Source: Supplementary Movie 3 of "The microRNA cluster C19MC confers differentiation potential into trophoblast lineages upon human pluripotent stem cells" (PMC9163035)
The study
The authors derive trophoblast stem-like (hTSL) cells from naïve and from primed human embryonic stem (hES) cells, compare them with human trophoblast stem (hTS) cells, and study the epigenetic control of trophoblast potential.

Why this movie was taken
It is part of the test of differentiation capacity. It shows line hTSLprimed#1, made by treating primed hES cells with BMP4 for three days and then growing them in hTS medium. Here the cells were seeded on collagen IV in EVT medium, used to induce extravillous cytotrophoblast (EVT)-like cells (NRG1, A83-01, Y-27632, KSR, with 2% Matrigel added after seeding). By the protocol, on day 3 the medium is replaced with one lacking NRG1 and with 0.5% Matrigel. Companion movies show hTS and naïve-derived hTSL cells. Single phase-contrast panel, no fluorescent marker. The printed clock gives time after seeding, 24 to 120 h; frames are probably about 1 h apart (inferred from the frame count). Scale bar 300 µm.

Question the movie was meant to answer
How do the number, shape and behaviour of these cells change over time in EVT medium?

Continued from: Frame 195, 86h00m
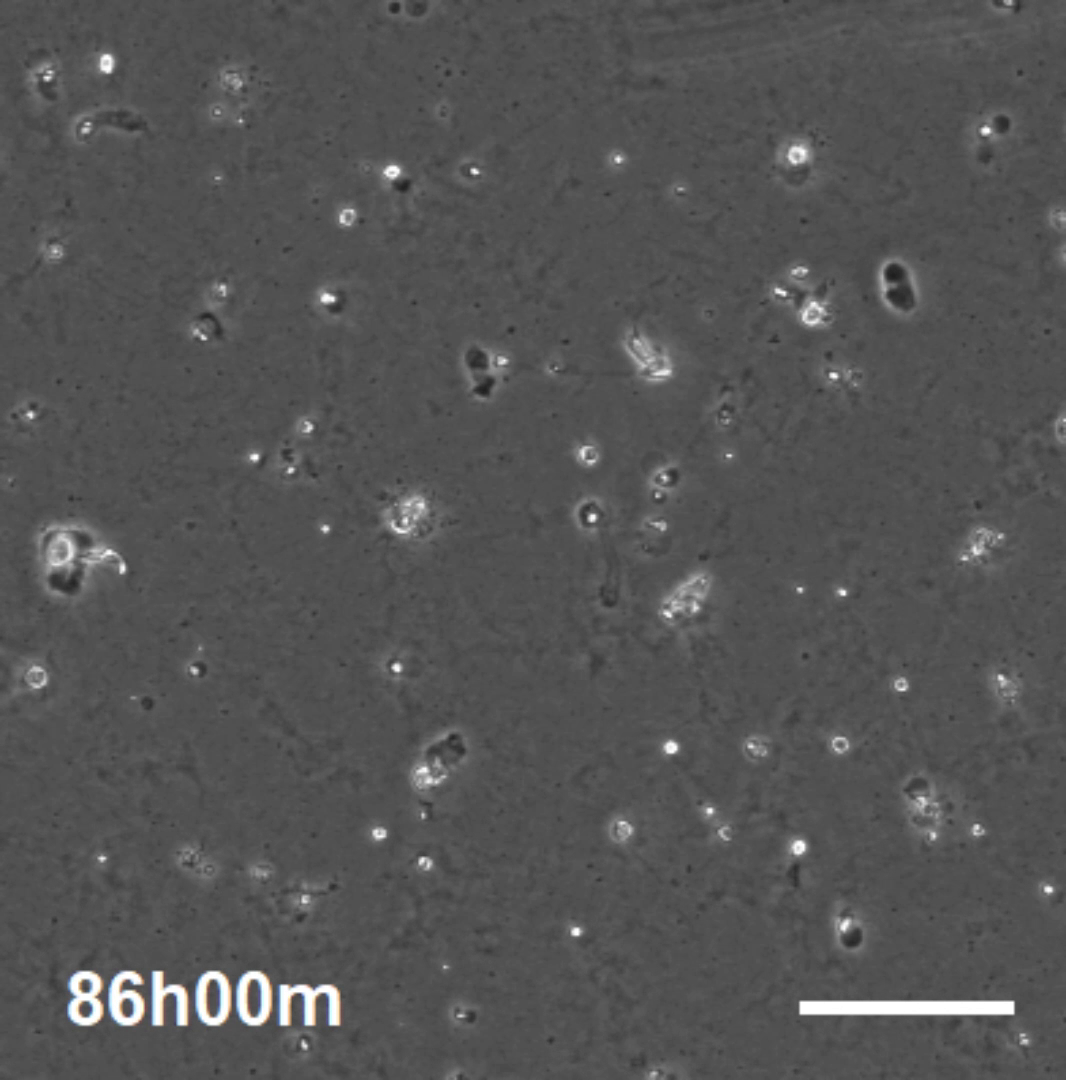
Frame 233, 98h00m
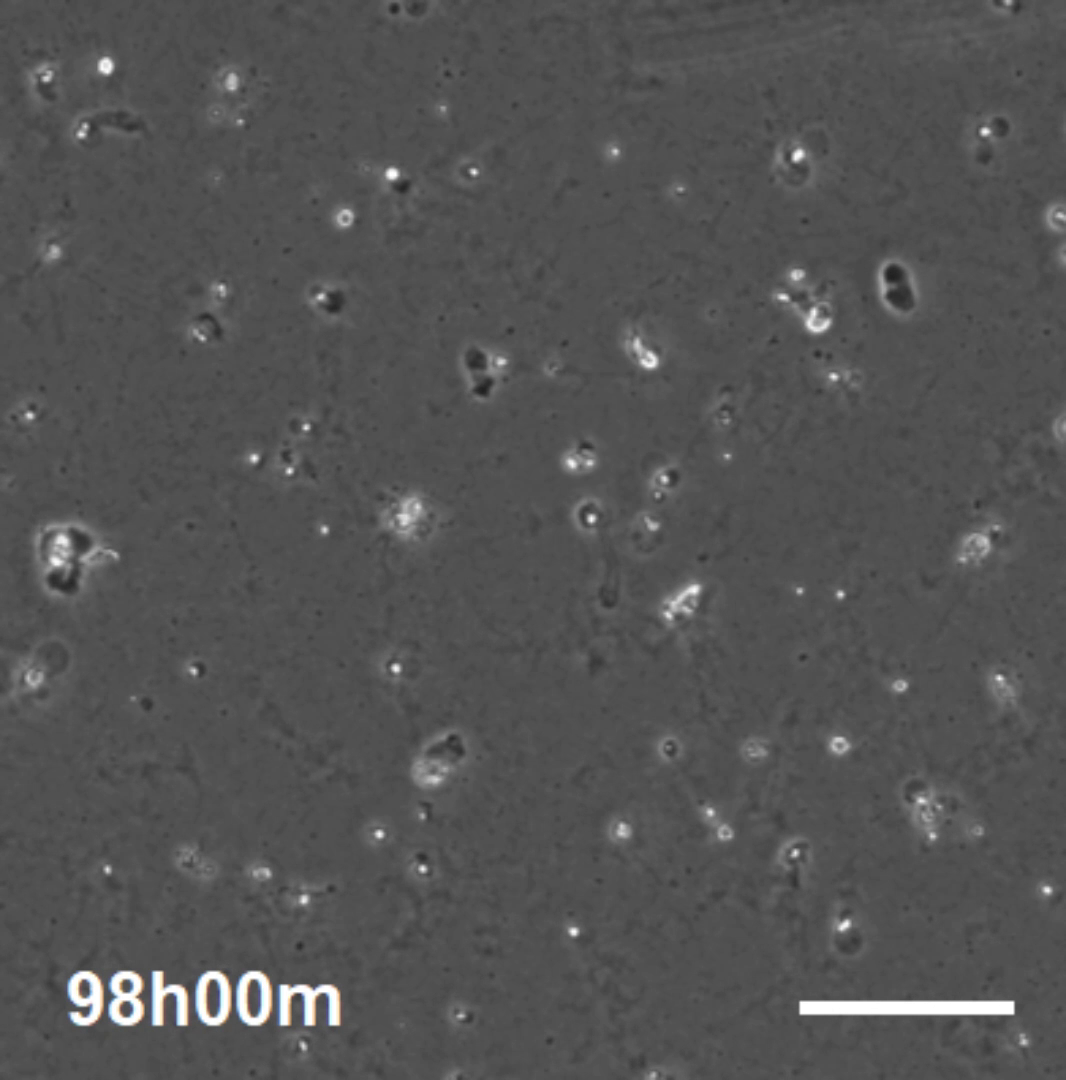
The last active cell is losing its spread area, and several rounded cells that had looked intact for days now break down. The crescent cell fans into a V at 88 h, draws together by 90 h and re-elongates by 94 h, then contracts into a small, bright form over the last four hours. Its adhesions probably no longer turn over into new ones, so residual contractility wins, though it has recovered from compact shapes before. The granular spindle, nearly static until about 94 h, narrows and condenses to roughly 80 µm, which favours dying over mere arrest.

Around them, compact cells lose their bright, smooth outline at different times, one lower-right cell by 96 h and another by 98 h. This asynchrony suggests individual deaths rather than a shared trigger. A lower-left cell turns ragged at 87 h and by 88 h bears two round dark discs, one of which enlarges and pales, which strengthens the membrane-blister reading. The late central recruit, round since its collapse, splits into bright lobes by 98 h, more likely blebbing than division. The left-edge cell's process loses its hook at 87 h but persists as a beaded strand that sways, bends and shows no adhesion, so an attached fragment is likelier than an active protrusion. Net growth is still absent.

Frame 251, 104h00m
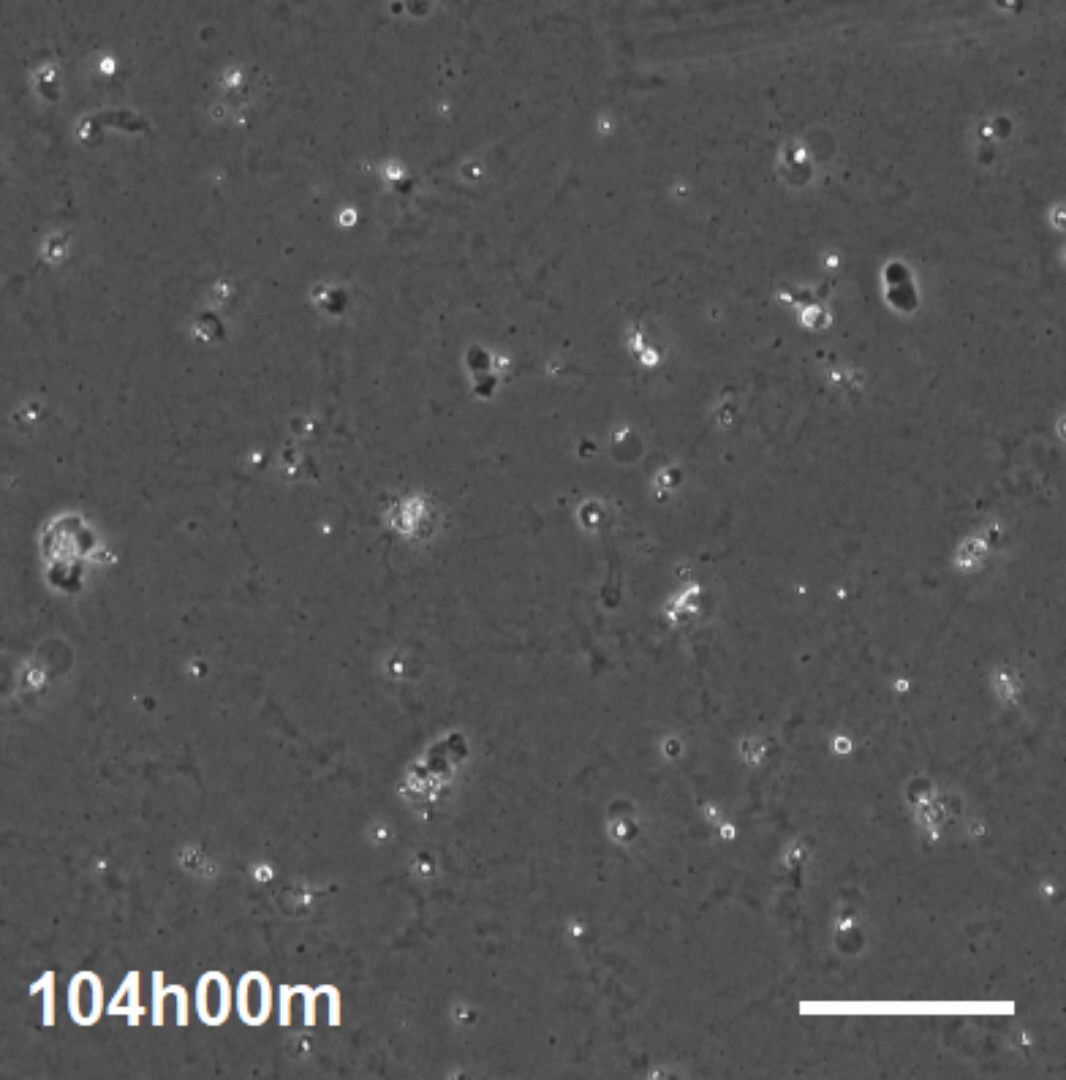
Three long-followed cells reach their end here, and the last cell that had been remodelling does not recover. The late central recruit, lobed at 98 h, separates into three bright fragments by 99 h that are dispersed by about 103 h, leaving only its small dark patch. The left-edge cell that polarized first, by now a faint ball, turns briefly bright at 101 h and then condenses to a small bright core by 103 h. Beside the lower dark patch, a large cell keeps a continuous, fairly smooth outline through 102 h, then within an hour becomes a ragged mass of bright granules that persists to 104 h. This fits apoptotic fragmentation, although membrane rupture is possible; abrupt ends at different hours again point to cells dying individually. The crescent cell stays contracted as two bright lobes and makes no new extension, so its matrix adhesion has probably failed, while the condensed spindle hardly changes.

In the lower centre, a dark disc forms beside a round cell by 101 h and remains, further supporting membrane blistering over spreading. The large left-edge cell becomes rounder and more granular, probably swelling or blebbing. The lower-left cell that had faded regains a compact, refractile outline by 101 h, so loss of contrast alone does not prove death, but nothing divides or migrates.

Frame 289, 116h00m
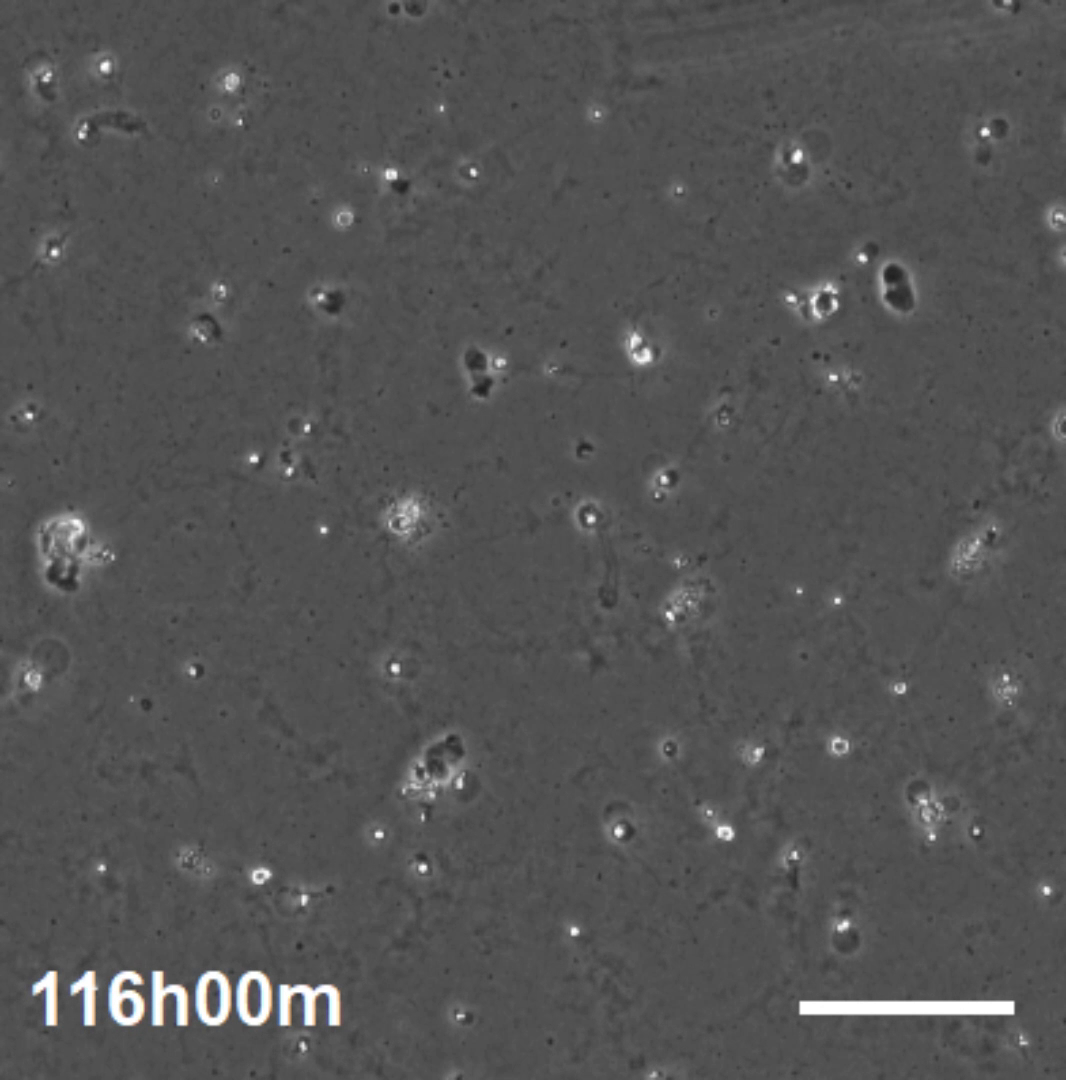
The last formerly spread cells are finishing their breakdown, and what still moves is mostly loosely held rather than migrating. The spindle right of centre stays condensed and refractile through 112 h, then loosens at 114 h and becomes a pale patch of granules about 70 µm across by 116 h. This settles my arrested-or-dying question: it has almost certainly died, probably by secondary necrosis or lysis after condensation. The crescent cell only compacts further.

By the upper-right dark patch, a smooth round cell lifts roughly 60 µm off a pronged dark hollow by 110 h, turns granular, then slips partway back as a beaded ring. Loss of outline along with reversal suggests a dying cell swinging on a weak tether, though residual motility is possible. The body with a pale disc that had been hopping near the centre leaves it after 108 h, and a body of the same form lies about 300 µm away at 109 h and lodges beside the lower dark patch by 110 h, its disc still attached. It is probably the same body; so long a jump in an hour is drift of a floating, ballooned cell, and the disc beside the disintegrating lower cell is this newcomer rather than that cell's own blister. No division or renewed spreading appears.

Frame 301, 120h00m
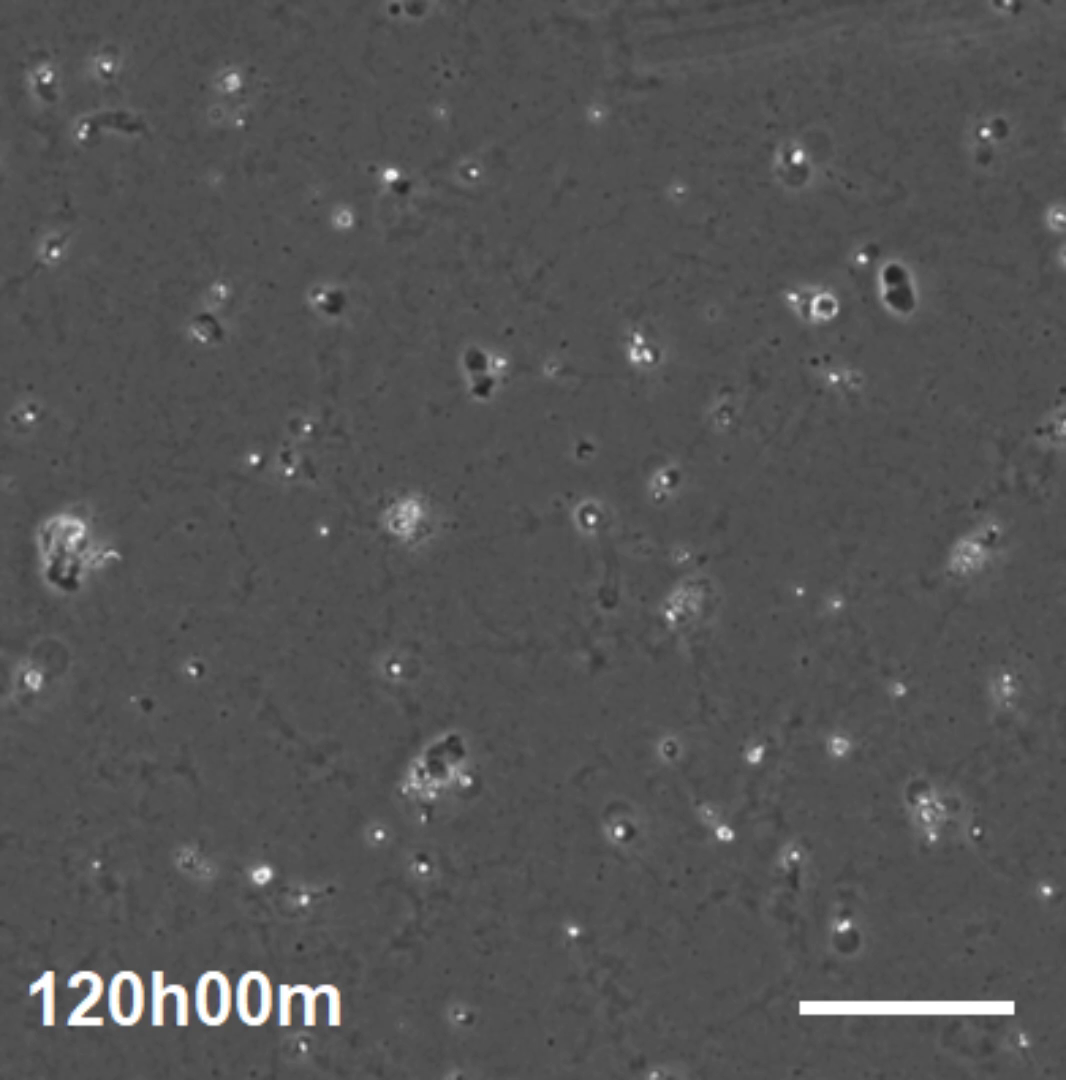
The culture ends as a nearly still field of dead or dying cells, with only a few compact refractile bodies of uncertain viability, so little more happens than passive movement and one further loss. At the right edge, a compact cell with a clear outline at 116 h is a ragged granular mass by 117 h and stays so, probably another individual death. The former spindle remains a patch of granules, and the crescent cell, now separate bright lobes, makes no extension. The strand trailing from the large left-edge cell alternates between beaded and hooked forms without lengthening, so on a disintegrating body it is more likely membrane debris than a protrusion. The disc-bearing body that had lodged beside the lower dark patch swings about 25 µm outward at 119 h and returns, as loosely tethered debris would.

Over the movie, a few cells polarized, but none sustained adhesion, dispersed or visibly divided. These cells therefore do not establish a surviving EVT-like population here. In the companion movies the hTS and naïve-derived cells also start sparse and mostly rounded, yet visible cell material rises from about 5% to 54% and from about 4% to 38% of the field by 120 h, against 4.6% to 3.3% here. EVT medium can thus support outgrowth, and the failure lies with this line or its culture; shape alone cannot separate a differentiation defect from poor survival.

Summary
EVT medium supplies NRG1, blocks TGF-β/activin receptors and ROCK, and offers collagen IV and Matrigel; competent trophoblast stem cells should attach, proliferate and scatter as elongated cells. Here the primed-derived cells began sparse and mostly rounded at 24 h. From about 30 h, a few built opposed adhesions and became spindles: one at the left edge by 30–33 h, and two near or right of centre by 37 h, the longest peaking at about 170–175 µm at 44–45 h. They stretched in place without dispersing. Attachment was failing from 46 h, when the longest spindle's lower tip drew in, and clearly by 54 h, before the scheduled NRG1 withdrawal at 72 h. A late recruit polarized at 62–71 h, collapsed by 72 h and fragmented at 98–103 h. One crescent-shaped cell kept swinging and re-extending around a fixed upper process until about 94 h. Rounded cells meanwhile became granular, ballooned or fragmented at different times, consistent with individual deaths. The long spindle condensed by 98 h and broke into granules by 116 h. By 120 h the field held mainly debris and dying cells.

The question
Number: no clear division or net growth occurs. Many bodies remain from 24 to 120 h, but most end granular or fragmented, so viable cells probably fall sharply. Shape: most stay round; a small minority become spindles (37 h), then retract or become granular (59, 86 and 120 h). Behaviour: cells protrude and contract in place, with no sustained migration or spread EVT-like population.

The companion movies sharpen this. At 24 h hTS and naïve-derived cells are also sparse and mostly round, but by 120 h visible cell material fills about 54% and 38% of their fields, as branching networks, from about 5% and 4%; here it goes from 4.6% to 3.3%. The difference therefore lies in what follows attachment: the others add cells and join up, whereas these few spindles detach and die. With one field per line and no markers, the movies cannot separate failed differentiation from poor survival. Nor does this show that every primed-derived line fails: other primed-derived lines, made with BMP4 and a WNT inhibitor, did form EVTs (PMC11016801).

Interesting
1. A cell that was round from 24 h until about 54 h enlarged, spread and polarized at 62–71 h, so rounding is not always death. Some cells may attach slowly or differ in integrin or trophoblast state. Confidence: moderate, from one cell. Test: track cells with a viability dye, then stain for ITGA5, ITGA1 and HLA-G.

2. From about 50 h the crescent cell swung one broad end, hour by hour, around a nearly fixed opposite process. One pole may mature an adhesion while the other cannot; residual contractility despite ROCK inhibitor, or declining inhibitor activity, may contribute. Confidence: the cycling is clear, the mechanism a guess. Test: image paxillin and myosin light chain phosphorylation, replenish Y-27632, or add blebbistatin.

3. Round dark discs form within about an hour beside failing cells, at 85 and 86 h on the right, 88 h at the left edge and 101 h in the lower centre, and most last to 120 h, typically beside a bright remnant. Membrane ballooning in secondary necrosis, driven in other cells by caspase-3 cleavage of DFNA5 (gasdermin E; PMC5216131), is a good candidate. The irregular dark patches are different: some are present from 24 h, others enlarge beneath living cells from about 26 h, and one stays unchanged after its cell has left, so matrix tracks or imprints are likelier there. Confidence: moderate for ballooning, low for the nature of the patches. Test: membrane dye, annexin V, propidium iodide and caspase-3/7 reporter, with labelled Matrigel; compare caspase and necroptosis inhibitors.

